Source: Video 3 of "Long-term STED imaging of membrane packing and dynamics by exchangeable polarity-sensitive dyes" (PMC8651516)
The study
The authors characterise fluorescent dyes derived from Nile red and made to stain the plasma membrane. NR4A has a short alkyl chain and binds membranes transiently (exchangeable); NR12A has a 12-carbon chain, does not exchange, and is the comparison dye. Both carry an anionic sulfonate group meant to slow flipping across the membrane. They are tested in model membranes and living cells.

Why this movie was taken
It belongs to the test of dye internalisation, and is the NR12A counterpart of a similar NR4A movie. Living C2BBe1 human epithelial cells (enterocytes) are labelled with NR12A (20–50 nM is the general cell-labelling range) and imaged in confocal mode, not STED, at room temperature. Single greyscale panel; brightness is dye fluorescence. One frame per minute for 1 h; the printed clock, apparently min:s, reaches 60:00. The file opens with a title card. A scale bar is shown, but its length is not stated.

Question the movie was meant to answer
Where is NR12A signal found in the cells (plasma membrane, cytosol, nucleus), and does this change over an hour?

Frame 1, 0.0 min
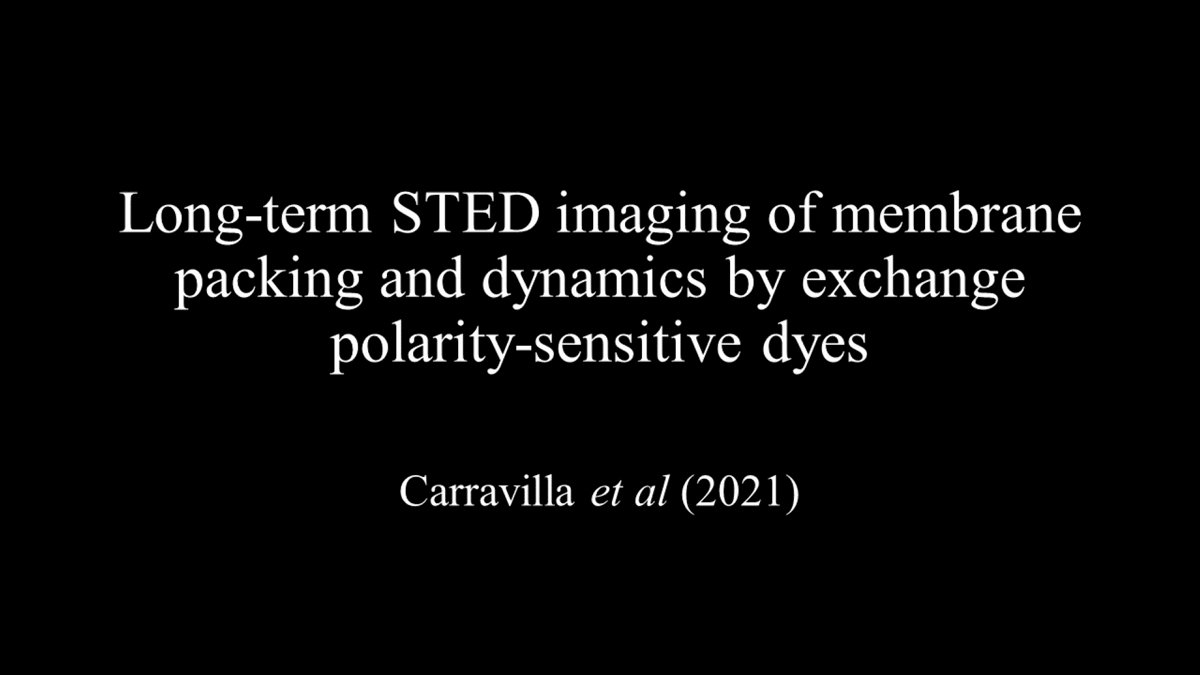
C2BBe1 cells are a brush-border-forming Caco-2 subclone, human enterocyte-like cells known to join into polarised sheets, with microvilli on the apical face and lateral membranes pressed against their neighbours. Their plasma membrane is not a fixed shell: endocytosis continually pinches off vesicles, and recycling and exocytosis return lipid to the surface. Flippases and the cost of dragging charge through the bilayer's oily core keep the two leaflets different.

NR12A enters this system from outside. Its 12-carbon chain should anchor it in the outer leaflet, and its anionic sulfonate should resist flipping to the cytosolic side. Nile red derivatives fluoresce strongly in lipid and weakly in water, so signal mainly reports dye inserted in membrane. Over the hour, dye carried in by endocytosis should appear as puncta, whereas dye that flips and spreads through internal membranes should give a diffuse or reticular haze around a dark nucleus. Room temperature probably slows vesicle traffic, so uptake may be lower than at 37 °C.

This opening frame is only the paper's title card and shows no cells, so the starting distribution of NR12A, and the cells' confluence and health, cannot yet be judged.

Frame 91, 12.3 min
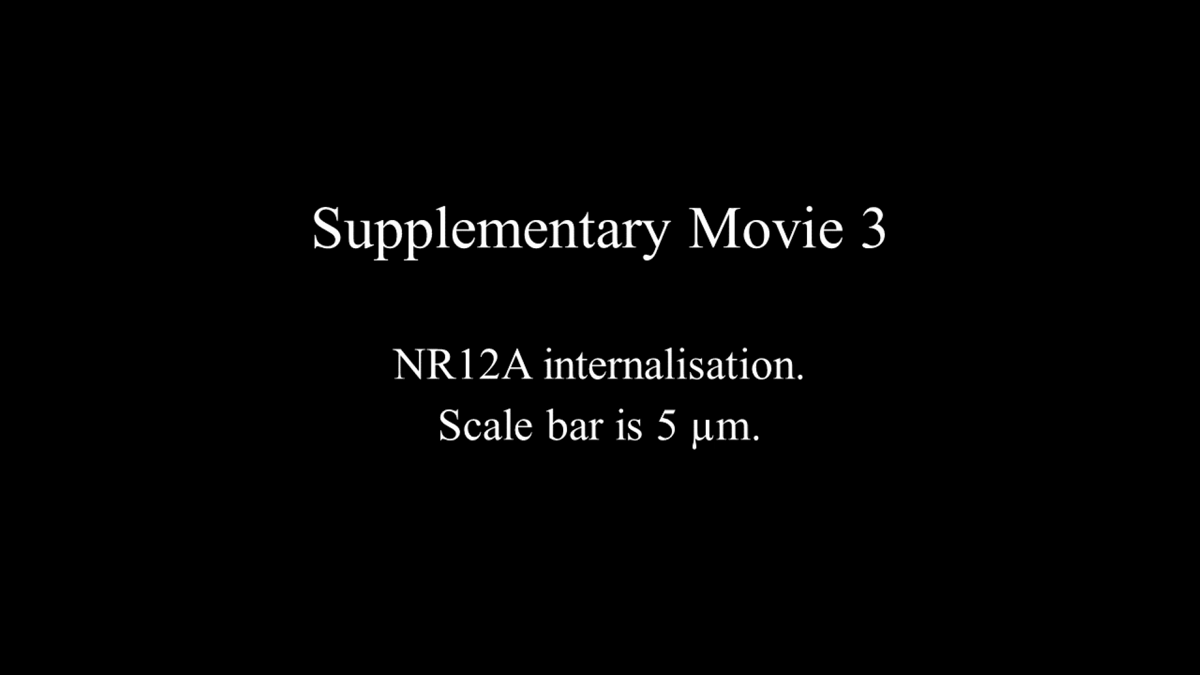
The enterocytes are still out of view, so this interval says nothing about whether NR12A has stayed in their plasma membrane or moved inward. A second title card names the process under test, NR12A internalisation, and the 12.3 min label is not twelve minutes of cell time; the cells' own printed clock has yet to appear.

The card does supply the missing scale: the bar is 5 μm. That sets what can be told apart once cells appear. Epithelial cells of this kind are typically 10–20 μm across, so nuclei and cell borders should be easy to separate. Single endocytic vesicles, usually around 0.1 μm, lie below confocal resolution and would show only as blurred spots, while larger endosomes and lysosomes could be seen as distinct puncta. Two touching lateral membranes, only tens of nanometres apart, would merge into one line carrying both neighbours' dye.

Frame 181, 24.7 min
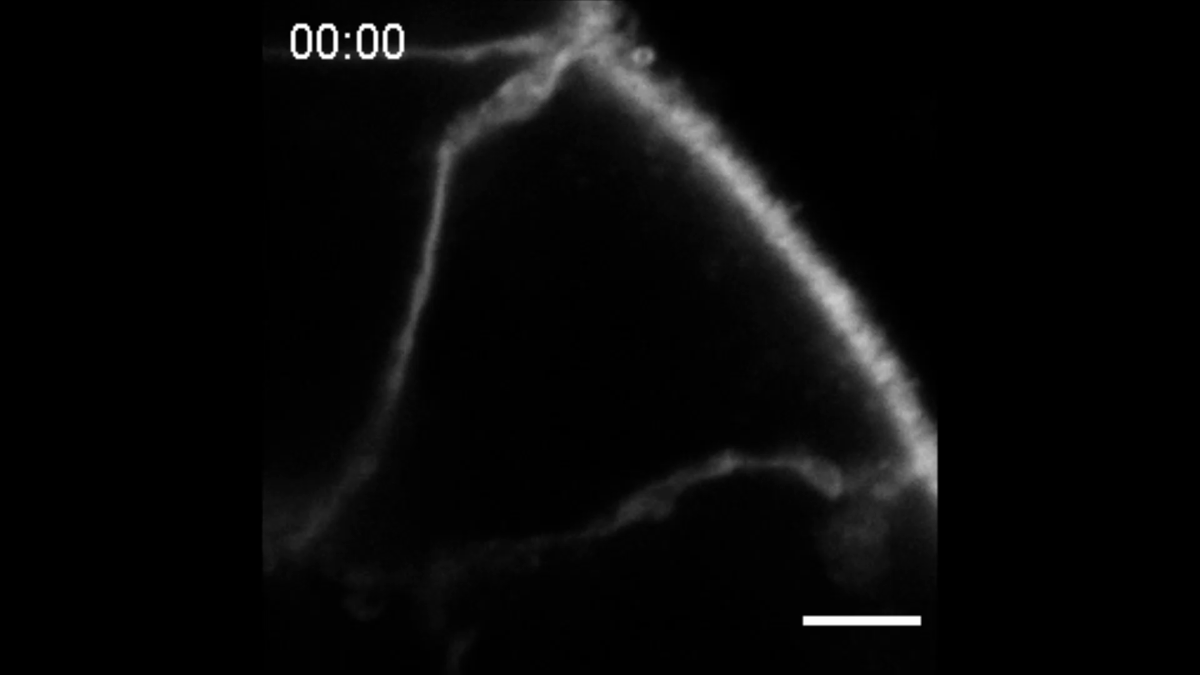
At minute zero on the cells' own clock, NR12A sits almost entirely in the plasma membrane. The central enterocyte, with sides of about 25 μm and its free side cut by the edge of the field, has a nearly black interior, so its cytosol and nucleus cannot be told apart. That is what an anchored, slow-flipping dye should give before much endocytosis.

The membrane is not labelled evenly. The surface facing cell-free space is a bright, fringed band about 1.5–2.5 μm thick, far too thick for one bilayer. It is probably densely packed microvilli, which put many membrane folds into each confocal spot. Contacts with neighbours are thinner and dimmer although they hold two membranes; besides having less folded membrane, they may receive less dye through the narrow gap between cells. Local swellings along them suggest ruffled or interlocking membranes.

A ring about 1 μm wide just outside the cell may be a shed or still attached vesicle. Most haze beneath the fringe could be out-of-focus membrane, but a few faint puncta stand out in it, so a little uptake has probably already happened.

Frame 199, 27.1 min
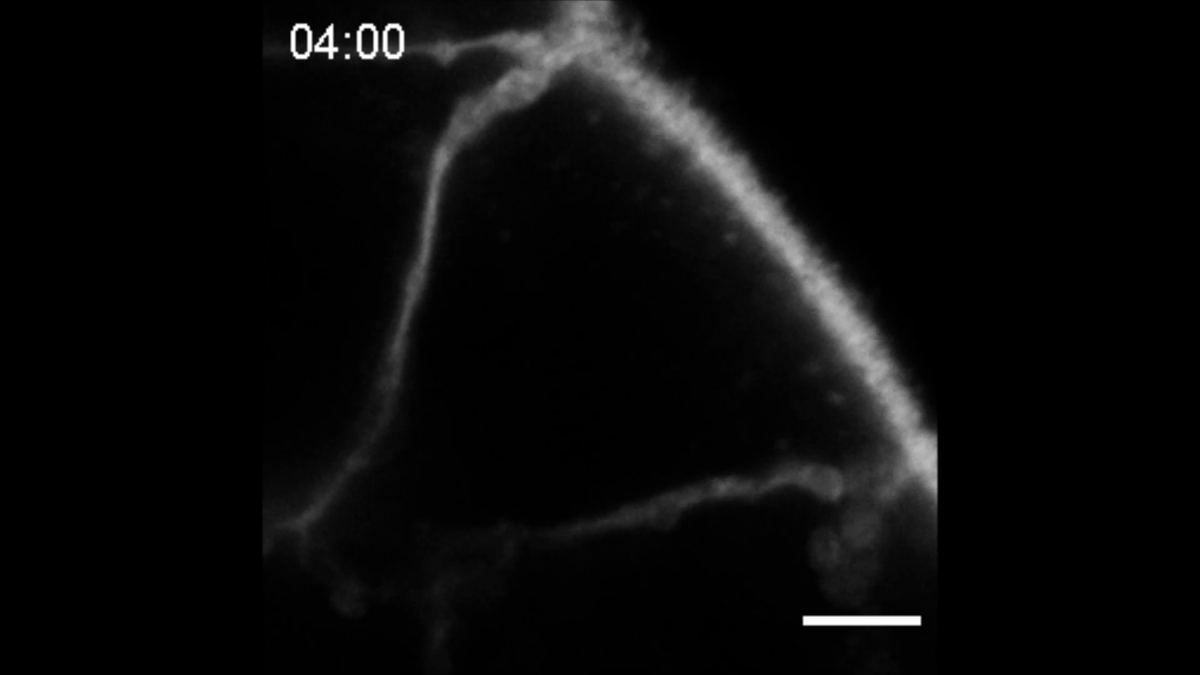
The enterocyte is taking NR12A-labelled membrane inward, most likely by endocytosis. Faint puncta already lay beneath the microvillus-like fringe at 0 min; they become clearer, and by three to four minutes about fifteen can be picked out, mostly about 1–3 μm inside it, with a few fainter ones deeper. At roughly half a micrometre across they are probably endosomes or vesicle clusters. Because they stay separate and the rest of the interior remains nearly black, vesicle transport explains them better than dye flipping into the cytosolic leaflet. Their position suggests uptake from the free surface, though that surface also carries the most dye, so uptake elsewhere could be harder to see. Most dye is still at the plasma membrane.

The cell borders are also remodelling. The lower contact loses its hump, moving about 1 μm locally, and the sharp bend in the opposite contact rounds off, perhaps as cortical actomyosin tension shifts. Beside the lower free corner, rounded membrane profiles about 1 μm wide become distinct; they could be blebs, folds or vacuoles. The ring outside the cell keeps its place for two to three minutes, which fits an attached vesicle or bleb better than a free one, and cannot be made out by four.

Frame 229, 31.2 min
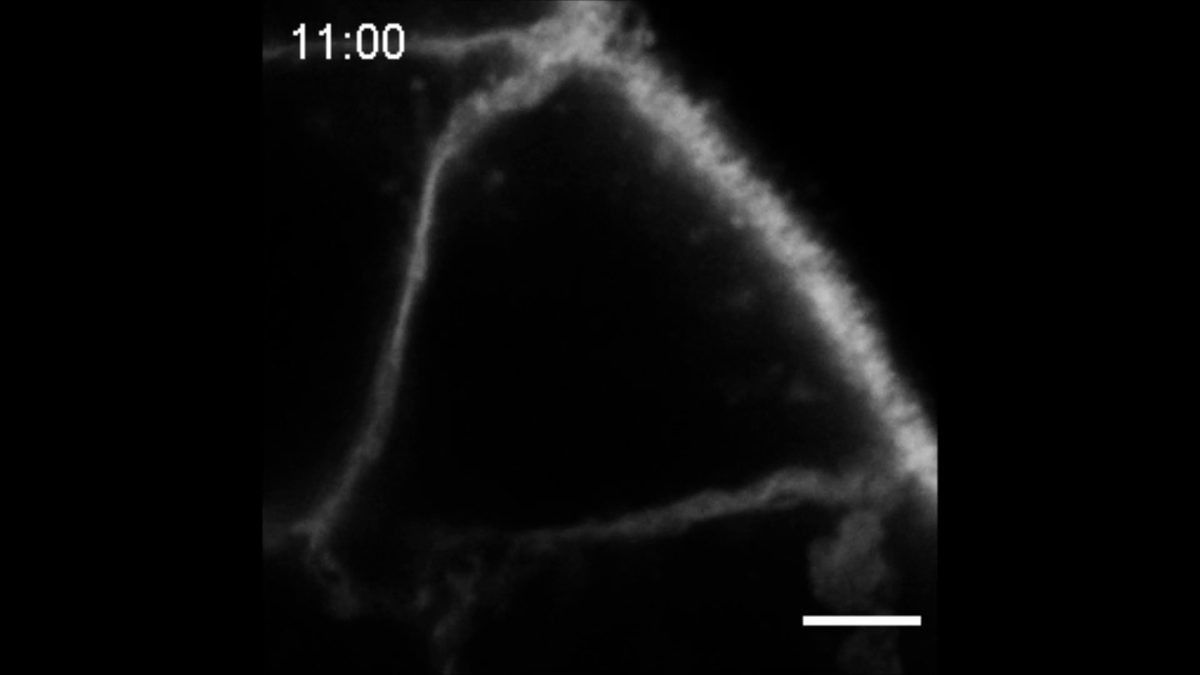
The enterocytes keep internalising NR12A in small carriers, with no sign of dye spreading through the cell. About half of the puncta under the free surface have a counterpart within half a micrometre a minute later, and few do after four minutes. They probably wander or move through the thin optical section, so disappearance need not mean recycling. By 10–11 min some look like irregular patches 2–3 μm inside the fringe, perhaps clustered or tubular endosomes, or vesicles moving during the scan. Puncta now also lie beside the upper lateral contact, in this cell and its neighbour. That weakens the earlier hint that uptake is confined to the free surface. The deeper interior stays nearly black.

The contacts gain dye faster than the free surface: by 11–12 min they are roughly 40% brighter, against about 20% for the fringe. Dye is probably still reaching the narrow intercellular spaces, though membrane moving into focus could add to this.

The fringe broadens into coarser tufts, as if microvilli are clumping or splaying. Between 8 and 10 min the lower contact loses its blunt knob and runs on toward the free corner, beside a lobed patch that brightens steadily and fits obliquely sectioned folds. At the opposite corner a membrane loop 3–4 μm long opens at 8–10 min and collapses by 11.

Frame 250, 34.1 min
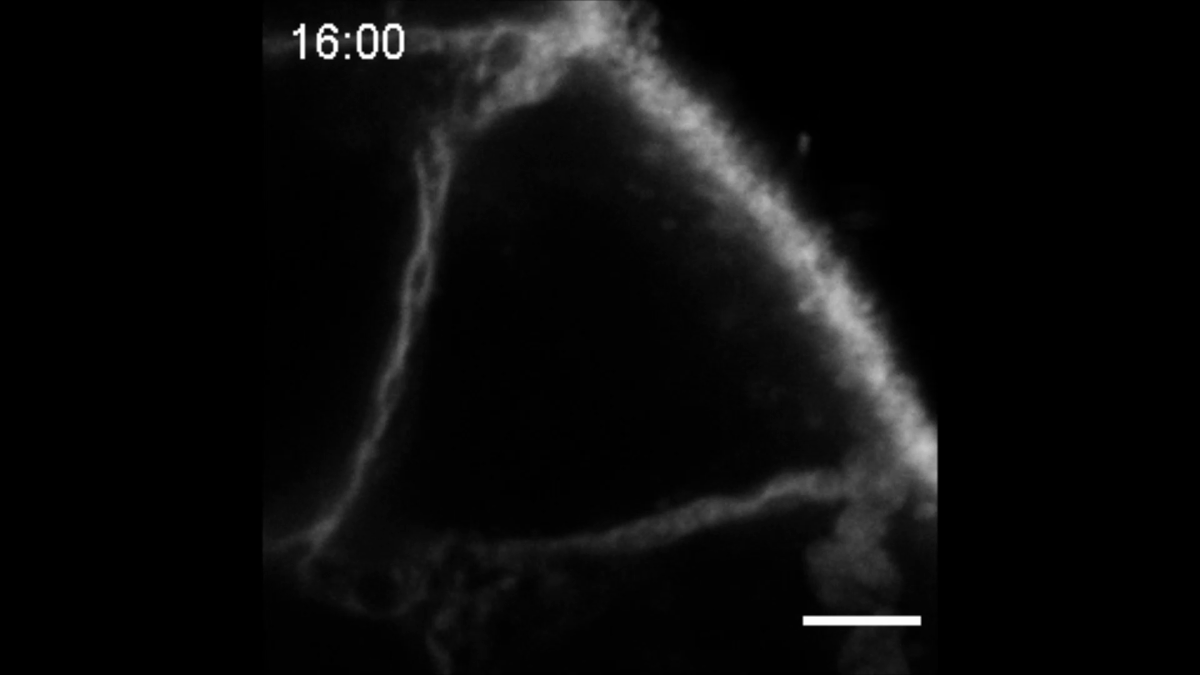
The enterocyte and its neighbour appear to be loosening their shared border. What read as a single merged line, the upper lateral contact, begins to split near its bend at 14 min. By 16 min it is two strands about 1 μm apart at the upper end, rejoining below around a narrow eyelet. The strands are probably the two cells' own membranes, parting where a lateral space opens and held together where adhesions such as desmosomes persist. Interlocking folds sliding into the optical section could look similar, especially since one strand ends abruptly. The contact thickens into an open mesh near the free corner, and at the opposite end a wide loop opens again from 13 min. The lower contact stays mostly single but keeps brightening.

Uptake shows no net gain; distinct puncta are at their fewest. A pair 2–3 μm beneath the fringe at 12 min blurs into one patch by 14 min and is dim at 15. The deep interior stays nearly black, so NR12A remains mainly at the surface.

At 16 min a bright spot on a thin stalk stands clear of the microvilli, which fits a long protrusion with a swollen tip.

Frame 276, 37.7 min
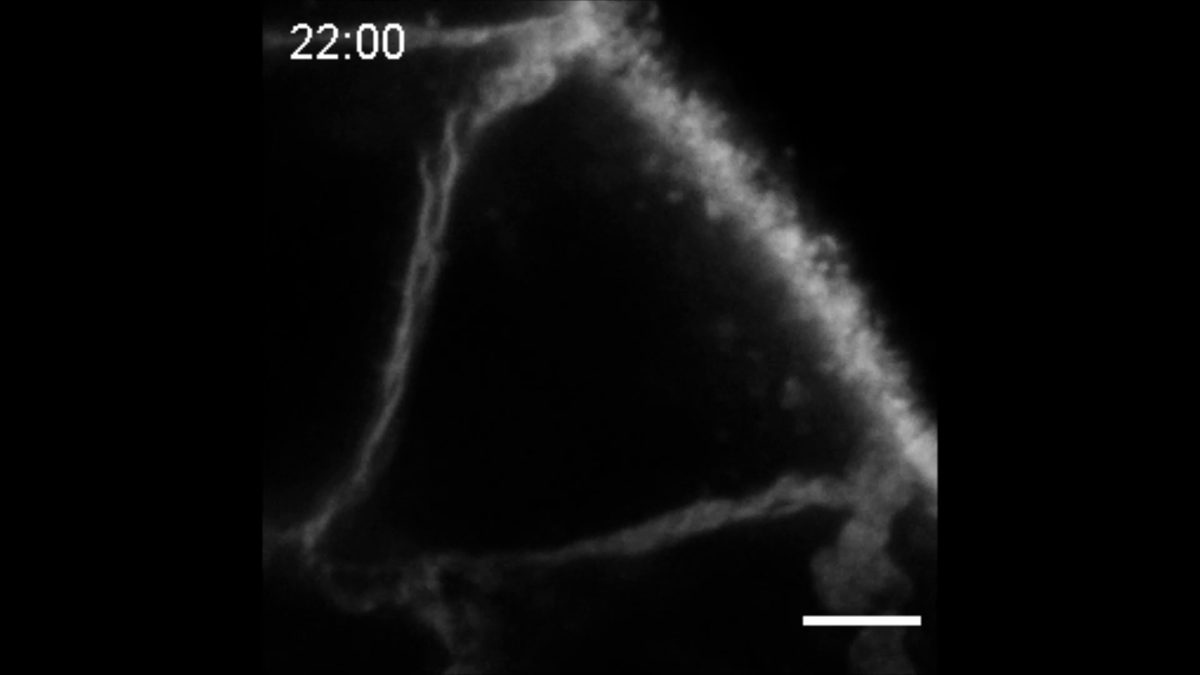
The enterocyte now holds some internalised NR12A in longer-lived compartments. A faint patch about 1 μm wide, roughly 3 μm beneath the fringe, stays almost in place from 17 to 22 min, close to where the earlier pair blurred together, and a smaller punctum nearer the upper corner holds from 19 to 22 min. These are probably tethered or slow endosomes, alongside mobile carriers. In pig jejunal enterocytes, lipophilic dye likewise stays for up to an hour in endosomes just beneath the brush border (PMC3790744). A brighter irregular patch near the lower corner at 22 min may be an endosome cluster, but the deep interior remains nearly black.

The free surface grows more tufted. From 20 min, bead-like spots under half a micrometre across crowd its outer edge, and a few lie just outside. These may be microvillar tips shedding vesicles, as reported in enterocytes (PMC7616328), or clumped tips seen end-on; detachment is not resolved.

Eyelets line much of the upper lateral contact, most fully at 19 min, favouring two membranes held together at intervals. By 22 min a stretch of the lower contact under 1 μm long also looks double near the free corner, though a focus shift could contribute.

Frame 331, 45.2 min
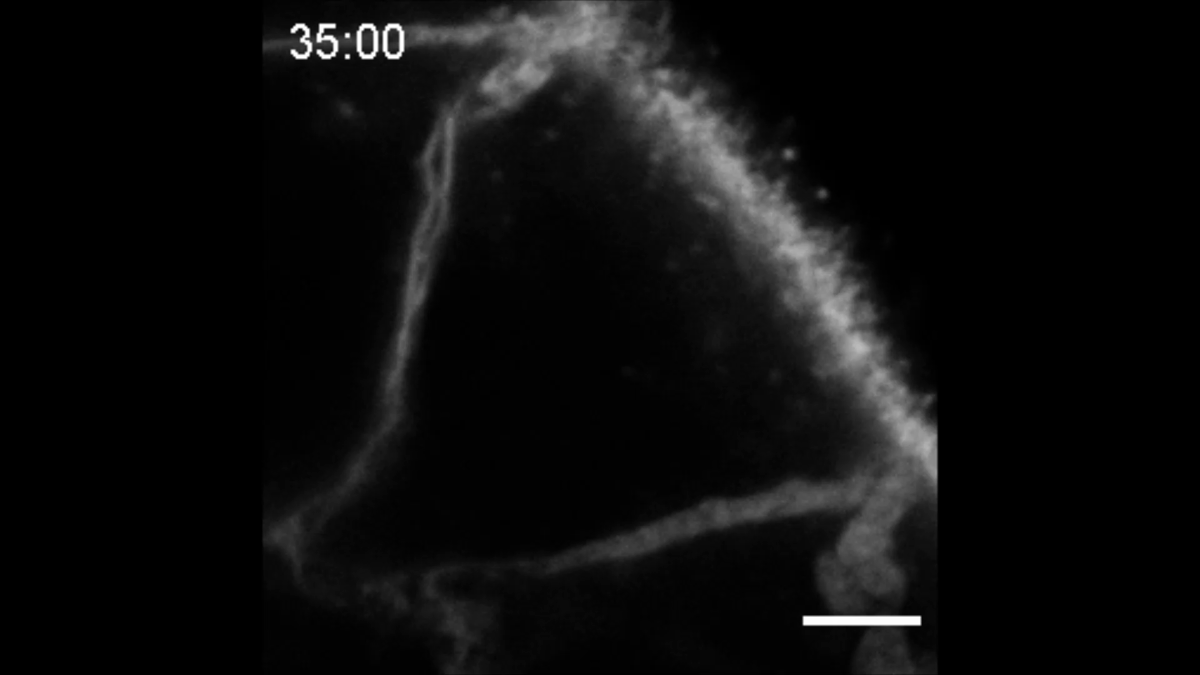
The enterocyte's borders keep remodelling, but the loosening has not spread. On the upper lateral contact the strand that ended freely joins its partner by about 30 min, enclosing an eyelet 2–4 μm long that is still open at 35 min. The two membranes have probably re-adhered at that end only, though folds shifting through the section could look similar. The lower contact shows its short doubled stretch on and off until about 30 min and is otherwise one thick band, now about twice as bright as at the start, while the fringe has gained only about 30%. The folded patch beside it has brightened still more. Dye has probably kept reaching these sheltered membranes, or more of them has entered the section. By 35 min the corner between these contacts has pushed outward by about 1 μm, and its loop has broken into patches.

Finger-like projections show more clearly along the free surface, supporting microvilli. Two round spots, about half a micrometre wide, sit clear of it at 35 min; they may be shed vesicles or long microvillar tips, since release itself was not seen.

Uptake remains modest: the cluster near the lower corner disperses or leaves focus by about 31 min, while a few puncta persist elsewhere, including in the neighbour. The deep interior stays almost black.

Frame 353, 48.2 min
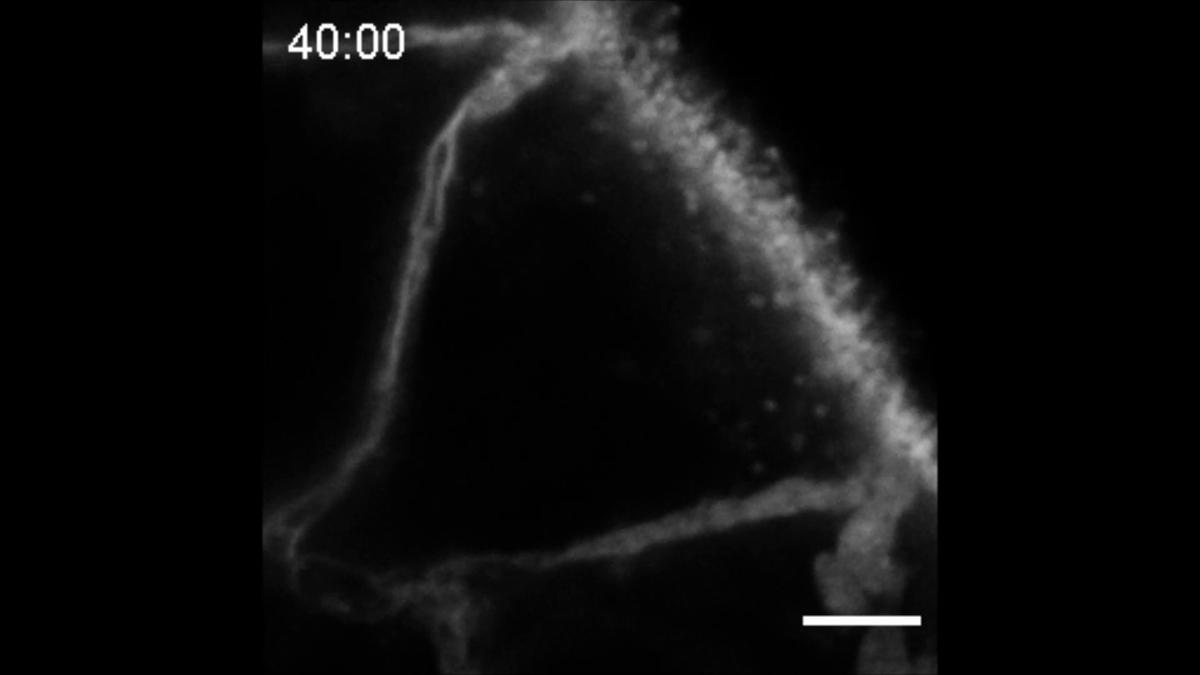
The enterocyte now holds more distinct NR12A-labelled carriers, a modest rise in uptake. From 36 min puncta become somewhat more frequent beneath the free surface, and by 40 min about half a dozen lie in a loose group near the lower corner, some several micrometres inside the fringe. They are probably endosomes from the microvillus-bearing surface, though sharper focus may reveal more of them. The deep interior stays nearly black, so dye is still confined mainly to vesicles.

The two spots outside the microvilli stay within about 1 μm of their places until 37 min, and one can still be followed at 39. A free particle that small should drift many micrometres per minute, so they are probably tethered vesicles or microvillar tips. Broken streaks beyond the fringe at 38 min only, by contrast, fit a loose vesicle moving during the scan.

The membranes of the upper lateral contact now enclose a cleaner eyelet, about 4 μm long at 38 min, so local separation persists. A loop also re-forms at the cell's opposite corner from 38 min, suggesting reversible folding or opening.

